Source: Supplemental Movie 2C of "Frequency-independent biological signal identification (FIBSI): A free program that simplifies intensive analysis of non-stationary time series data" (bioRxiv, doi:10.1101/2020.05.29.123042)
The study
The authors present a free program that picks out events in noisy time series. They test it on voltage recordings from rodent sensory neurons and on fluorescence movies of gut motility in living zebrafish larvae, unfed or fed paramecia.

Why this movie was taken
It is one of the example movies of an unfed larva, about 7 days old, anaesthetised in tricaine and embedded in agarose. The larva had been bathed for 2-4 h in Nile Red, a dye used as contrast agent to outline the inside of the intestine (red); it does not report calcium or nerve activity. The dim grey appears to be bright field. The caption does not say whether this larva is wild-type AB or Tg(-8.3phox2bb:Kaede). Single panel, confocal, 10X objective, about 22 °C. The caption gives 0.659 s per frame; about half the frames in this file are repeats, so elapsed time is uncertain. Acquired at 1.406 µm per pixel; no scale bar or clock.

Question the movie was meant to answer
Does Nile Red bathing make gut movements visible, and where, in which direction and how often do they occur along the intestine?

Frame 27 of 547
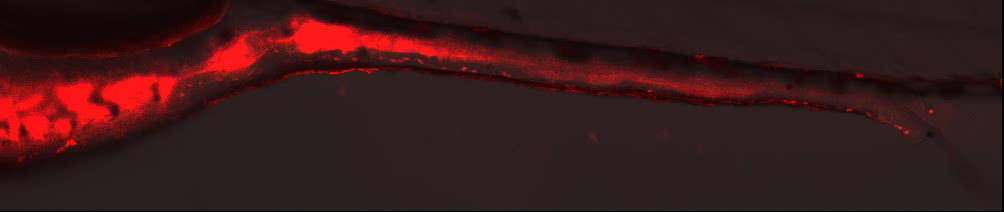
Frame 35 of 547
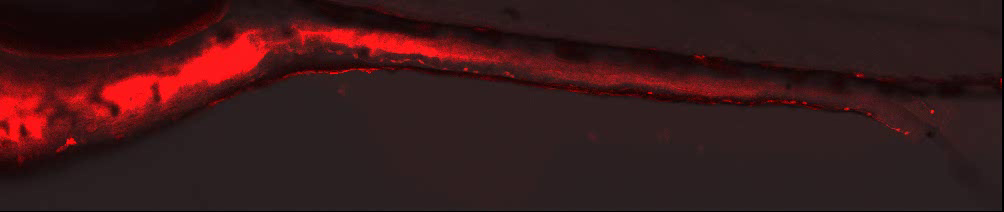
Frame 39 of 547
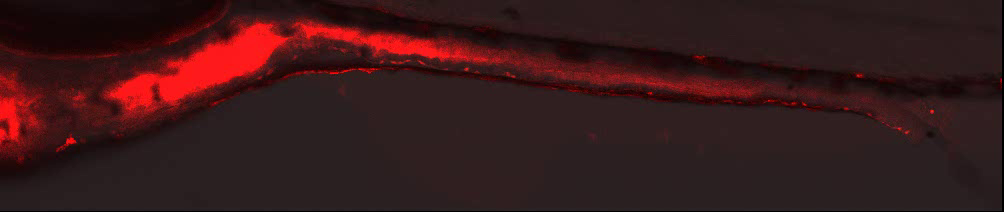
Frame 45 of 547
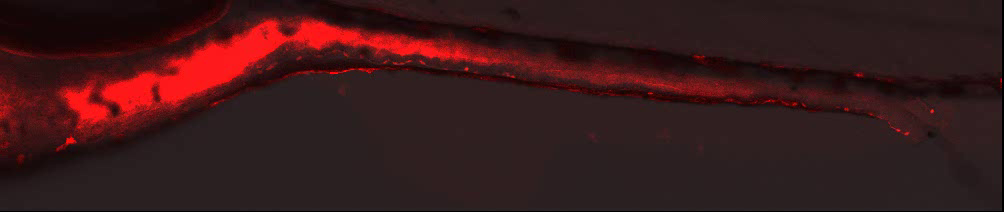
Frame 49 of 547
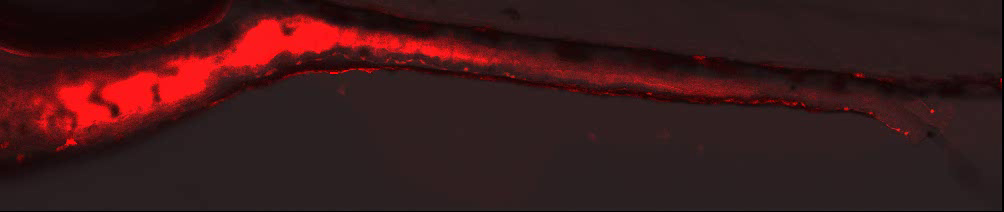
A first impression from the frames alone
Rear-bulb and front-bulb contractions run at different rates, with a delay that grows wave by wave and then an apparently skipped wave. Seen: necks form in the rear bulb near frames 27, 55, 83 and 108, about 28 frames apart. The pool ahead of the largest fold is lost at about frames 35-39, is empty at 77-83, and is only partly lost at 119, so its losses are about 40 frames apart. The lag from neck to pool loss therefore grows from roughly 10 to 20 to over 30 frames while the emptying gets shallower. No separate forward emptying was noted for the fourth neck. The notes treat these as single waves of varying depth. Inference: either conduction along the bulb is decremental, with growing delay and a dropped beat (as in Wenckebach block), or the front bulb has its own slower oscillator only loosely coupled to the rear. The steady growth in lag fits both.

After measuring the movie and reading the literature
Front gut drifts against rear gut's beat
In one unfed zebrafish larva the rear of the foregut squeezed about every 28 frames and a part nearer the mouth about every 34, so the delay between them grew over three waves and then reset once, and two of the six front squeezes began on their own rather than on arrival of the rear wave.

Untested points first. Nothing here records muscle, nerve or pacemaker activity, nothing was decoupled or paced, and the pattern was not seen in any of three other scored movies. What follows is one drift-and-reset cycle in one unfed larva.

Foregut contractions in this larva mostly start near the bend and run toward the mouth. The first reader noticed that rear and front do not keep the same time, and kymographs and lumen widths over all 547 frames bear that out for frames 1-180. The rear bulb narrows seven times, about 28 frames apart; a site about 55 pixels nearer the mouth narrows six times, about 34 apart. The lag runs 5, 13, 18, 24, then 7, 9.

The account needs correcting. The pool the reader watched (x about 70) empties near 39, 80 and 120, but a segment between it and the rear contracts six times, so two delays were added together. The fourth rear neck was not simply unanswered: a front contraction had begun at frame 104 and the two seem to meet near x 180.

Where front contractions start is the test between failing conduction and a separate front rhythm, and it is mixed. Two of six begin apart from or ahead of the rear wave: the first large one starts at x about 70 at frame 34 and spreads both ways, and the frame-104 event leads its neighbour, though by only two to three frames. One of six starts at the join and fits delayed conduction. Three of six are continuous with a rear wave. From frame 385 on, four of four scored front events follow x about 200 at short lags on a 38-frame rhythm, so there is no drift there; an apparent faster rhythm at the bend is only partly detected.

I favour a slower front rhythm loosely coupled to the rear, at about 0.55, with Wenckebach-like conduction or a mixture at 0.2. Constant delay is rejected: in movie 2E the lag stays at 6-9 frames in 11 of 11 events, and in 2B at 5-9 in eight conducted waves, although many 2B waves are lost without any growth in lag. Movie 2A was not scored.

The paper says frequencies can differ within and between regions, and Fig 4J plots fewer events at the mouth-ward ROI; it pools the foregut and, in the passages read, describes no slip. The nearest opened paper, PMC7494877, describes growing phase and lost waves at frequency steps in mouse intestine. What is left as new is the setting: a larval fish foregut, with waves running toward the mouth.

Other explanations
(a) Decremental conduction with growing delay and a dropped beat (Wenckebach). For: the lag series, event 72, and the reset to continuous waves at 146 and 177. Against: event 41 begins at x~70 and spreads back toward the rear; event 108 begins slightly before its neighbour. 0.2, including a mixture in which conduction fails and the front then escapes with its own beat.
(b) Irregular front contractions without a lasting rhythm, lag growth by chance. For: five front intervals, 0 of 3 repeats. Against: regular ~38-frame intervals at 393-508, though those are locked with x~200. 0.12.
(c) Passive dye shift as the rear relaxes and refills. For: rear brightness rises as the front empties. Against: closure to 2-4 of ~30 px and local narrowing at x~135 in frames 105-107. Wall motion was not cleanly separated from dye. 0.1.
(d) Imaging artefact (focus, saturation, repeated frames). Against: threshold-independent minima, no repeats; a single confocal plane leaves out-of-plane movement open. 0.03.

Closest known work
Nearest: PMC7494877 (opened, passages). Mouse small intestine: coupled oscillators desynchronise at low-coupling points, giving frequency steps at which every few waves terminates, with phase difference rising slowly and then fast at the dislocation. Same: growing phase, then a lost wave, between a faster and a slower segment. Left as new: only the setting (larval fish foregut, mouth-ward waves), with one cycle in one animal against repeated dislocations in mouse. PMC4740389 (opened, passages): model giving steps at low coupling. PMC8821699 (opened, passages): zebrafish larvae, regular weak caudal movements, likely slow waves, 1.1-1.7 cycles/min; no steps in passages read. PMC11611181 (opened, passages): zebrafish kymographs, anterior intestine mostly retrograde, pooled metrics. PMC11602112 (opened, passages): bulb frequency 0.036/s at one region. PMC6568239 (ballan wrasse): search result only, not opened.

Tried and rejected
Repeated frames as a cause: none found. Detrending artefact: raw widths give the same minima. Constant conduction delay with the jitter of 2B and 2E: 0 of 100,000 resamples reached a lag range of 19 frames; this rejects constant delay only and pools jitter from other larvae. It does not separate Wenckebach from two oscillators.
Not run: scoring of movie 2A; a midline-straightened kymograph; an independent detector for the late x290 minima; a quantitative wall-motion test free of red leakage. The call budget was spent. Not possible from these files: calcium or electrical recording, pacing, gap-junction block, more larvae. Frames 200-385 are too shallow to score reliably.

